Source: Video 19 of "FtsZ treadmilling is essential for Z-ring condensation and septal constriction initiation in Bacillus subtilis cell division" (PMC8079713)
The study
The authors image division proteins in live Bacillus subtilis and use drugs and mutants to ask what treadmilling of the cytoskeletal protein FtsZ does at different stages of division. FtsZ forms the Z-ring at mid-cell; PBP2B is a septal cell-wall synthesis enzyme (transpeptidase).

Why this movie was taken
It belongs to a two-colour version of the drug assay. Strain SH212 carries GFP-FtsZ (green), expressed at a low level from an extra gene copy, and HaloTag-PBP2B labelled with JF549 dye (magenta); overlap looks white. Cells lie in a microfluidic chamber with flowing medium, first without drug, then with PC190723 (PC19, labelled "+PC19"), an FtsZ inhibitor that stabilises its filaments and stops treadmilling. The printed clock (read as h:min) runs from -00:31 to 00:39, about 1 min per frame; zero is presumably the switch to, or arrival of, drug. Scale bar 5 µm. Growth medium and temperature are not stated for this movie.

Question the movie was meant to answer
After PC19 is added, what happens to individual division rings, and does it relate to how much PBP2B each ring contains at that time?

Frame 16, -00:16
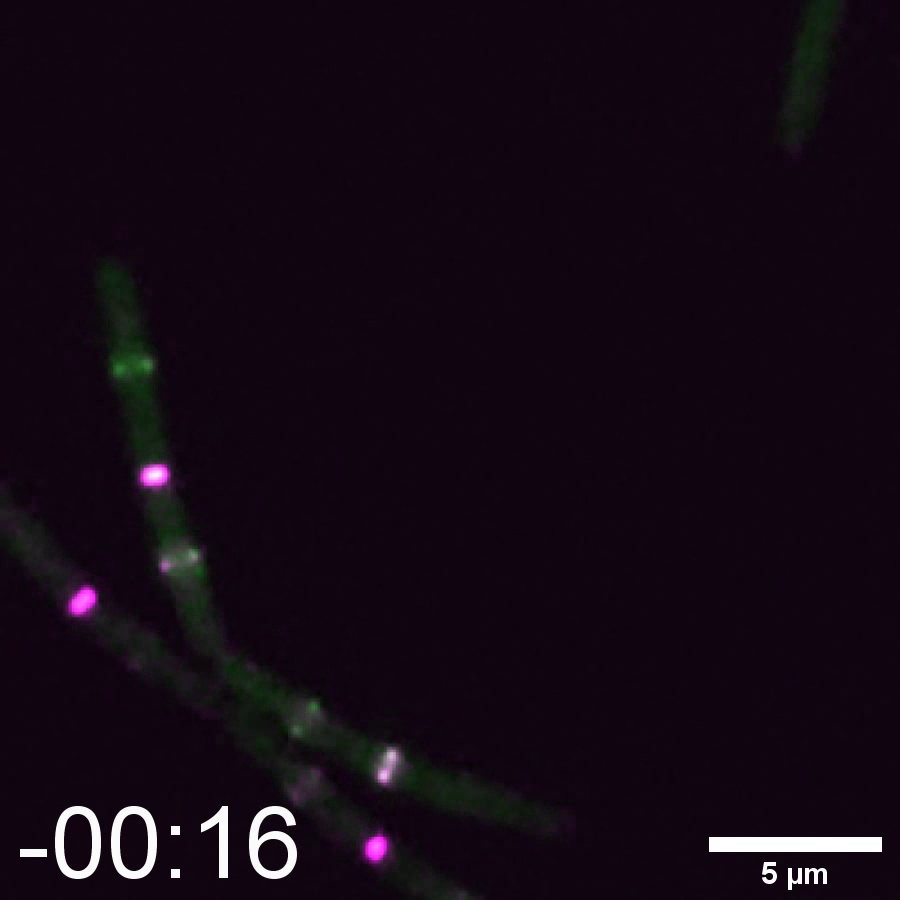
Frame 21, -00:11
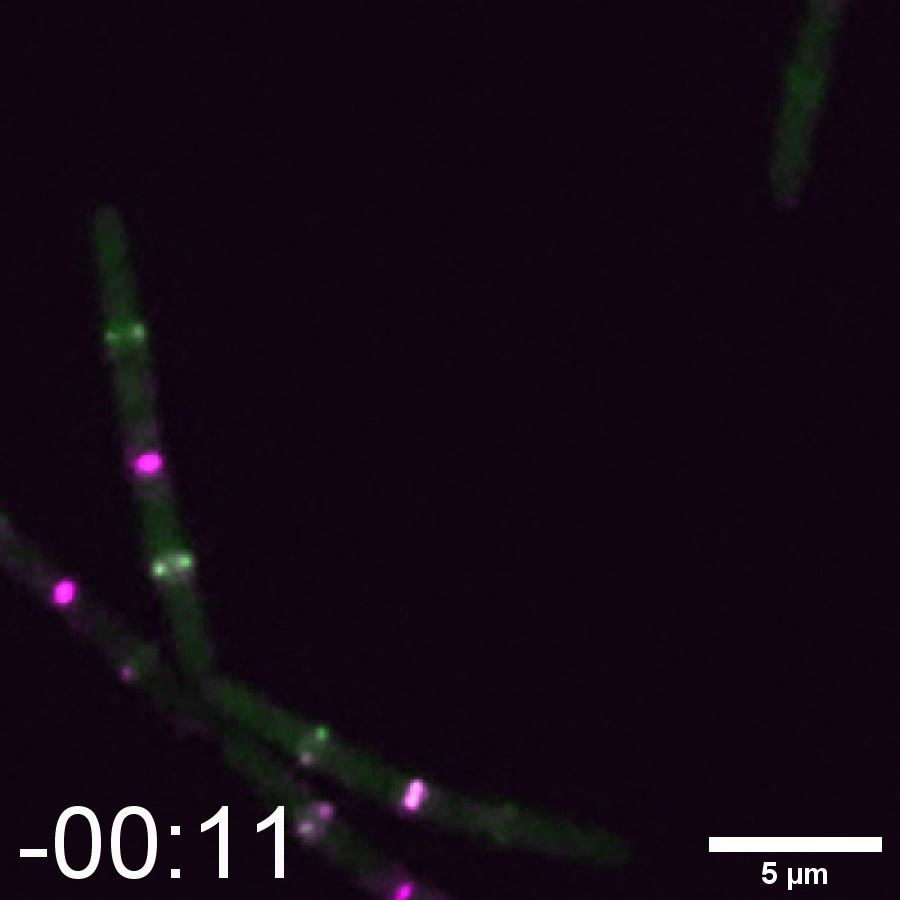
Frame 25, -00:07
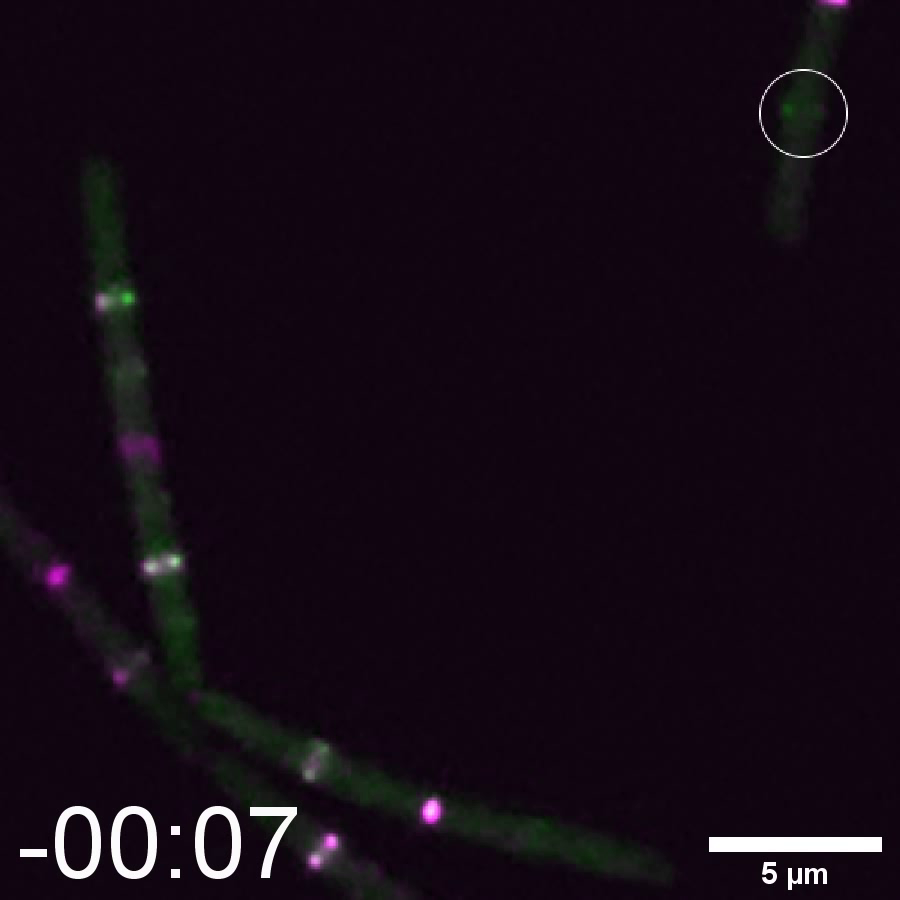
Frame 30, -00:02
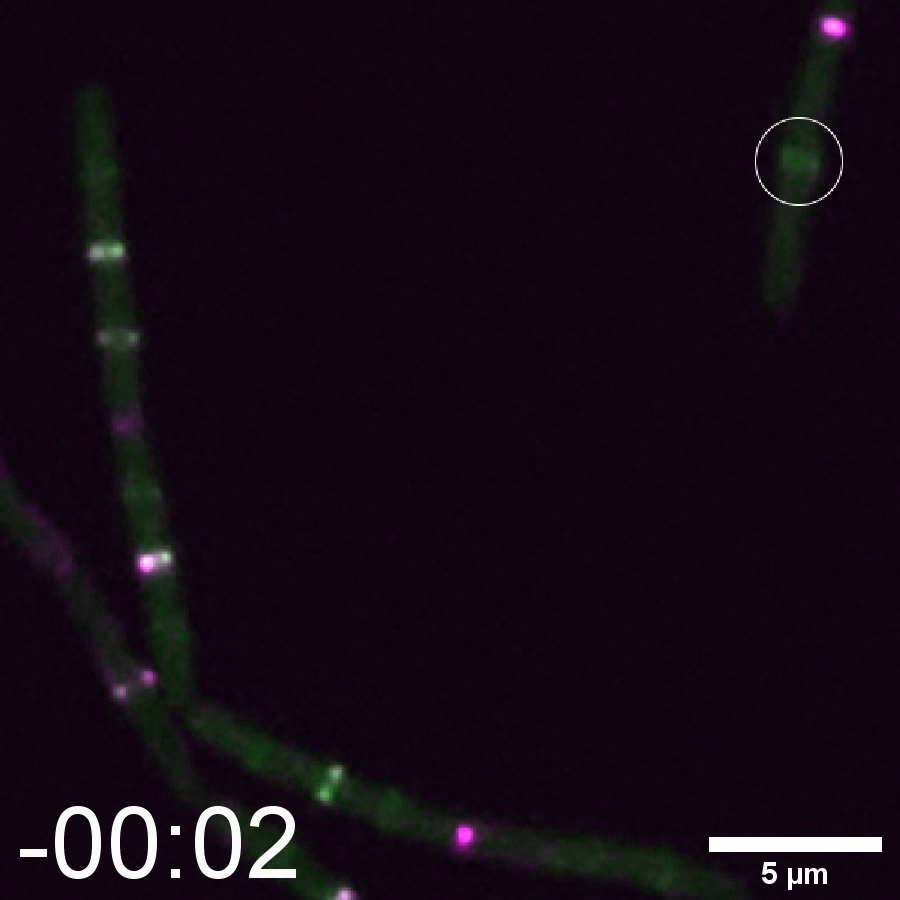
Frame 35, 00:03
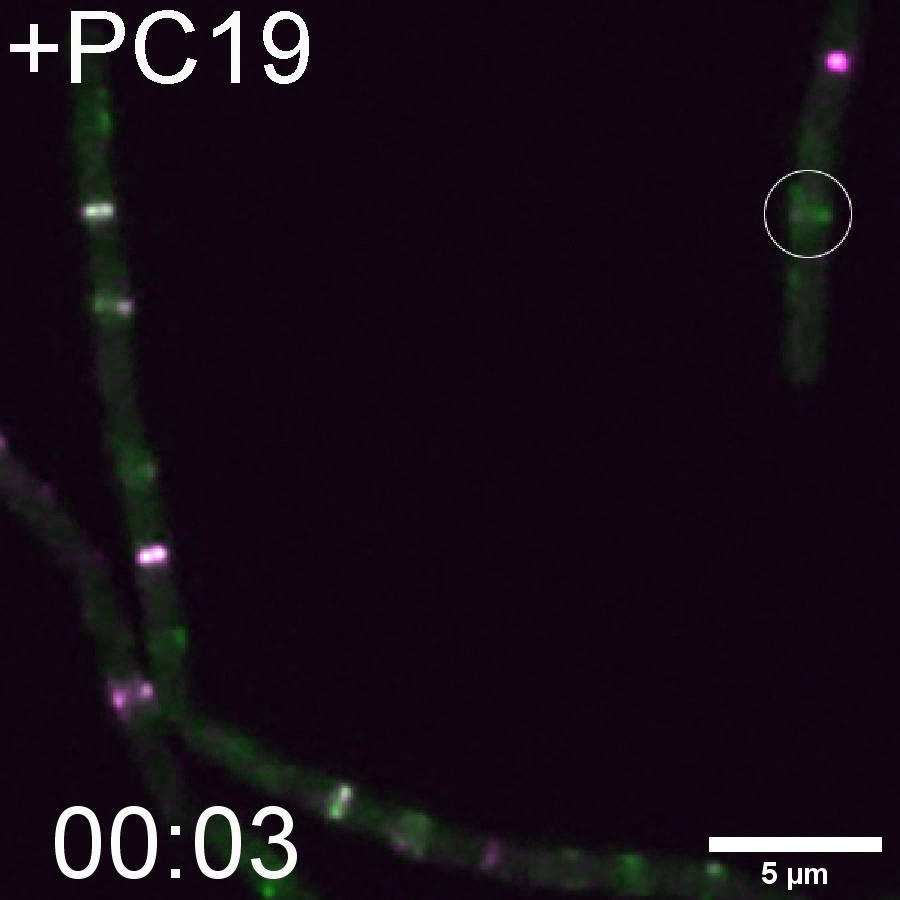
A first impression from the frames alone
PBP2B stays longer as a compact spot at the last stage of closure under PC19. Seen: before drug, the mature upper septum is compact at about -00:16 and loses its PBP2B focus by -00:07. The far septum is compact by -00:07 and gone by about 00:01. That is roughly 8-9 min each, and one lower-chain septum takes perhaps 12. Under PC19, the end-cell septum is compact by 00:07-00:09 and faint by 00:20. The septum nearer the bend is compact from 00:09 to about 00:23. The lower-chain septum is compact from 00:27 and still present at 00:39. The septum beside the circled cell enters view at -00:07 already compact and FtsZ-poor, yet a focus remains to about 00:33. Inference: PC19 spares narrowing but may delay the terminal step (final plug synthesis or synthase release), perhaps through slower PBP2B motion, lost FtsZ-dependent cues, or the general growth slowdown. The notes compare narrowing rates but not this terminal dwell time.

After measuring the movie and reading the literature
Drug-treated septa release their wall enzyme slowly
In the septa measured, with the FtsZ-freezing drug PC19 present, the wall-building enzyme PBP2B faded from nearly closed division sites over typically 7-11 minutes instead of about 2; the cause is untested.

Untested first: no DMSO-only PBP2B movie, no resistant FtsZ and no membrane marker is available. So solvent, drug specificity and true closure cannot be checked here.

A Bacillus septum closes like an iris. PBP2B shrinks to one spot, then vanishes. The first reader thought this spot lingers under PC19. In the source movie four untreated septa took 4-8 min from compact to half signal; two treated septa took 11 and 14, a third about 9 by a stricter start. But fade times there overlap and bright septa saturate. Video 20 is the same field.

Videos 21 and 22 carry a genetic label. In fast growth the 80-to-20% fade took 2.3 min in 14 untreated septa and 6.9 in 15 treated; about 11 of the 15 were slower than every untreated one. In slow growth it took 2.3 min in 6 and 10.9 in 5; all 5 were slower. A saturation-proof test using every automatic track repeated this in Video 21 (13 against 18 septa, 0.8 and 3.9 min). In Video 22 the same test failed (p=0.25) because of three tracks that vanished in one frame; inspection suggests lost objects, not closures. The hand-selected septa there gave p=0.0025.

Slower growth is a poor explanation. Slow-growing untreated septa narrow about 2.5 times more slowly yet fade just as fast, and PC19 cut area growth by only about a quarter. Against my reading: total time from 1000 nm to half rose 1.5-fold, matching the paper's overall slowdown; my narrowing measure found no significant change where the paper reports 1.5-fold; and two untreated septa in Video 14 took 5.1 and 7.4 min.

The mechanism is inferred. PBP2B moves more slowly under PC19, so the last hole may fill slowly. PenG also gave long fades, in 4 of 5 scored septa. Alternatively, frozen FtsZ may hold the machine: at half PBP2B, FtsZ was 18-24% of its maximum in 4 of 4 untreated septa and 34-76% in 4 of 4 treated, though PC19-induced spots may add to this.

The paper reports slower constriction overall. Its figures for this assay (Figs 3, 4; Supplementary 19-22, 25) do not time the disappearance. The nearest paper opened, PMC10994842, reports slower PBP2B motion. What remains as new is the slow final fade.

Verdict: seen and repeated in two independent fields, one per growth condition. Cause and mechanism are open.

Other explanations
1. DMSO solvent (about 10% as sole cause; NOT testable here). 1% DMSO lengthens constriction in unadapted cells, 19 to 24 min; pre-adaptation of these movies is not stated. Against: the effect size; slower constriction alone does not slow fading.
2. Proportional slowdown of growth or constriction (8%). For: area growth fell about 25%; total <1000 nm to half is 1.5x. Against: slow-growth untreated septa fade in 2.3 min.
3. Saturation, brightness or dye loss (3%). Against: the saturation-proof test repeats it; the label is genetic in Videos 21 and 22. It does still weaken the length-based and main-movie numbers.
4. Time on the microscope, bleaching or medium switch (4%). Against: untreated fades show no evident trend before the drug; three septa half-faded within 2 min of the PenG switch took 1.6-3.0 min. This does not test long exposure.
5. Hand selection or censoring (4%). Against: all-track test in Video 21. In Video 22 the all-track test was not significant (p=0.25) until three lost objects were removed.

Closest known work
Nearest opened: PMC10994842 (2024, by search terms). B. subtilis PBP2B under PC19 still moves but slows from 13.4 to 8.1 nm/s, and synthesis continues. Same drug and protein; the passages read do not time departure at the end of division. Left as new: the several-fold slower final fade.
PMC8079713 (source, opened): same movies; whole-constriction slowing, no release time.
PMC7921118 (opened by search terms): with ADEP, division completes once PBP2B has arrived; different drug; no terminal timing in the passages read.
PMC10994846 (S. aureus, abstract only): constriction independent of treadmilling.
PMC2844427 (MinCDJ promotes divisome disassembly, abstract only): different perturbation.
Four searches found no report of delayed PBP2B departure under PC19; the search covers titles and abstracts only.

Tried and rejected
First tracker split rings into two dots; replaced (27, 29). Video 20 rejected as a replicate (10). Main-movie fade does not separate the groups (33). Narrowing shows no significant change by my measure, unlike the paper's 1.5x, so I do not claim narrowing is unaffected. An all-track test in Video 22 failed (p=0.25) until three lost objects were identified (43, 44). Video 14 has two slow untreated fades (33). A constant FtsZ-to-PBP2B lag was not established (26). Text and scale-bar tracks excluded; hand selection was not blinded.

